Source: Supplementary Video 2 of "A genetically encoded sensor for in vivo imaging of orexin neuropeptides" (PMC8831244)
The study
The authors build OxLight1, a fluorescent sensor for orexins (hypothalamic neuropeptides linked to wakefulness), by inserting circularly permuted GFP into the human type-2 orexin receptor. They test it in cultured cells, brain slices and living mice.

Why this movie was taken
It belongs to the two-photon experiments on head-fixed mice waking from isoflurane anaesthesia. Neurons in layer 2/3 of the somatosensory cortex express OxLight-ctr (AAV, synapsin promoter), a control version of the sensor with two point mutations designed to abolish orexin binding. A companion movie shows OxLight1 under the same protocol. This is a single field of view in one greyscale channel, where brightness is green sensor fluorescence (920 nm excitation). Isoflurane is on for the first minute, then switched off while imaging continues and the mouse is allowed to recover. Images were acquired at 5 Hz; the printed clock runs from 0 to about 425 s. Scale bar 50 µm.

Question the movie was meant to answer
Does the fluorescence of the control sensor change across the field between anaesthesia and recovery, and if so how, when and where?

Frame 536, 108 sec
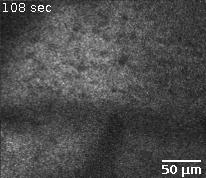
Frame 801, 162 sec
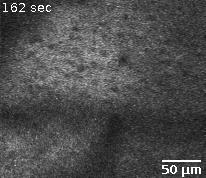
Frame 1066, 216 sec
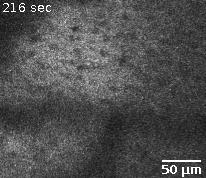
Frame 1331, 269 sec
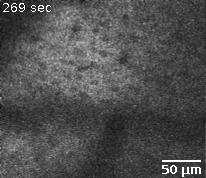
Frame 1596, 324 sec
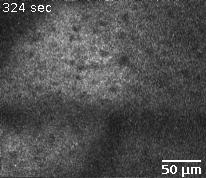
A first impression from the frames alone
A sensor designed not to bind orexin brightens after isoflurane is switched off and stays bright. The notes measured a baseline steady to about 1%, a rise starting 30 s or so after switch-off, and a plateau near 10% that lasts more than 200 s. The contact sheets agree: the neuropil is visibly brighter from about 206 s than before 85 s. A non-binding control was expected to stay flat. Inference: changed blood absorption, a depth shift, alkalinisation as breathing recovers, or residual peptide binding could each contribute. A lasting plateau makes a brief movement unlikely as the whole cause. With one field, it is unknown how general this is.

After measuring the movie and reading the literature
Control orexin sensor brightens as mice wake
A sensor built not to detect orexin looks about 10% brighter after isoflurane is switched off, a change the paper already plots for eight fields; the cause is untested but is more likely blood absorption or slight tissue movement than orexin.

The control sensor really does brighten. After a steady minute (noise 0.85% per frame), the field average leaves baseline at 92 s, about half a minute after isoflurane is switched off, and settles 9.8% higher to the end. Lateral drift, repeated frames and saturation are ruled out. The rise has two steps with a dip near 175 s, and it is uneven: 98% of pixels gain, but from 2% to 22% between the 5th and 95th percentiles, with the largest gains in one wedge of the upper left. Fine texture changes as well (correlation 0.933 across the two states, 0.974-0.978 within each), although the same cell outlines remain. These are seen, in one field.

The cause is not shown. No vessel dye, depth stack or reference colour exists. My best guess is altered absorption by blood above the plane as isoflurane dilation reverses, with some tissue displacement. Two checks limit that guess. Gain is not concentrated beside vascular shadows; it is larger far from them, within what shifted maps give by chance. One shadow edge retreats with the rise and returns during the dip, but its step-to-step changes do not follow brightness, another shadow is nearly unchanged, and a third widens. A depth shift is therefore a strong rival, and pH is open, because the paper's pH test measured the response to ligand rather than the control's resting brightness. Residual orexin binding is unlikely: 10 uM peptide gives essentially no response, and the control rise starts earlier than OxLight1 in the companion movie (92 against 153 s, one movie each).

The finding is already in the paper. Fig. 6d,e shows 7 of 8 control fields rising and 1 falling, mean about 10%, and Extended Data Fig. 10b,c shows the brighter awake histogram and the drop when isoflurane is turned on. The authors use it as the reference that OxLight1 exceeds; the passages I read and searched do not discuss its cause. Other figures and supplements that touch the experiment add no control data.

The kind of effect is known. Inert GFP shows uneven brightness changes in two-photon cortex, attributed to blood absorption; GFP mimics a serotonin sensor's signals; and isoflurane widens arterioles by about 64%, although recovery of diameter after sevoflurane was slower than this rise. What is left as new is a map of one field. A depth stack, vessel dye and an inert red protein would settle the cause.

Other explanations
1. Axial shift or tissue deformation as the largest part (about 30%). For: texture correlation falls below its ceiling, contrast rises, shadow edges move unequally; it also falls in the OxLight1 movie (0.994 to 0.910), so it is not special to the control. Against: the same cell holes persist, no lateral drift, and the shift would have to brighten 7 of 8 fields. Untested: needs a reference stack.
2. pH change as carbon dioxide clears (about 12%). For: slow, nearly field-wide, not tied to shadows. Against: a 10-fold range between 5th and 95th percentile pixels and 1 of 8 fields falling. The paper's pH test shows OxLight1 response to ligand, not control resting brightness, so it is open.
3. Residual orexin binding (<5%). Against: near-zero response to 10 uM peptide in HEK cells and neurons; onset at 92 s against 153 s for OxLight1, one movie each, different mice.
4. Display or laser gain (<3%). Against: regions differ and shadow cores hardly change.
5. Autofluorescence: not testable in one channel.

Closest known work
PMC8831244 (opened), nearest: the same rise, plotted for 8 control fields; no spatial map of the control change and no cause found in the passages read. PMC12119086 (opened): inert GFP in two-photon mouse cortex changes brightness unevenly, attributed to haemodynamic occlusion; differs in awake behaviour and smaller size (about 1% at running onset). PMC10853926 (opened, passages): GFP controls mimic serotonin-sensor signals in somatosensory cortex; whisker stimulation, fast decreases. PMC11568297 (opened, passages): isoflurane dilates adult arterioles to 164%; no sensor signal. Left as new: only the map of one control field (uneven gain, texture change, two steps).

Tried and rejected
Lateral drift, repeated frames, saturation, global gain change: none found. Gain concentrated at shadow edges: not supported. Shrinkage of all shadows: rejected, 1 of 3 measured shadows retreats, one is mixed and one widens. Frame-to-frame coupling of shadow edge and brightness: absent. Nucleus holes +10.4% against neuropil +15.5%: holes were chosen partly on the late image and an offset or out-of-focus light gives the same sign, so it does not discriminate. Dropped from the first draft: the claim that the wedge is tied to the shadow.

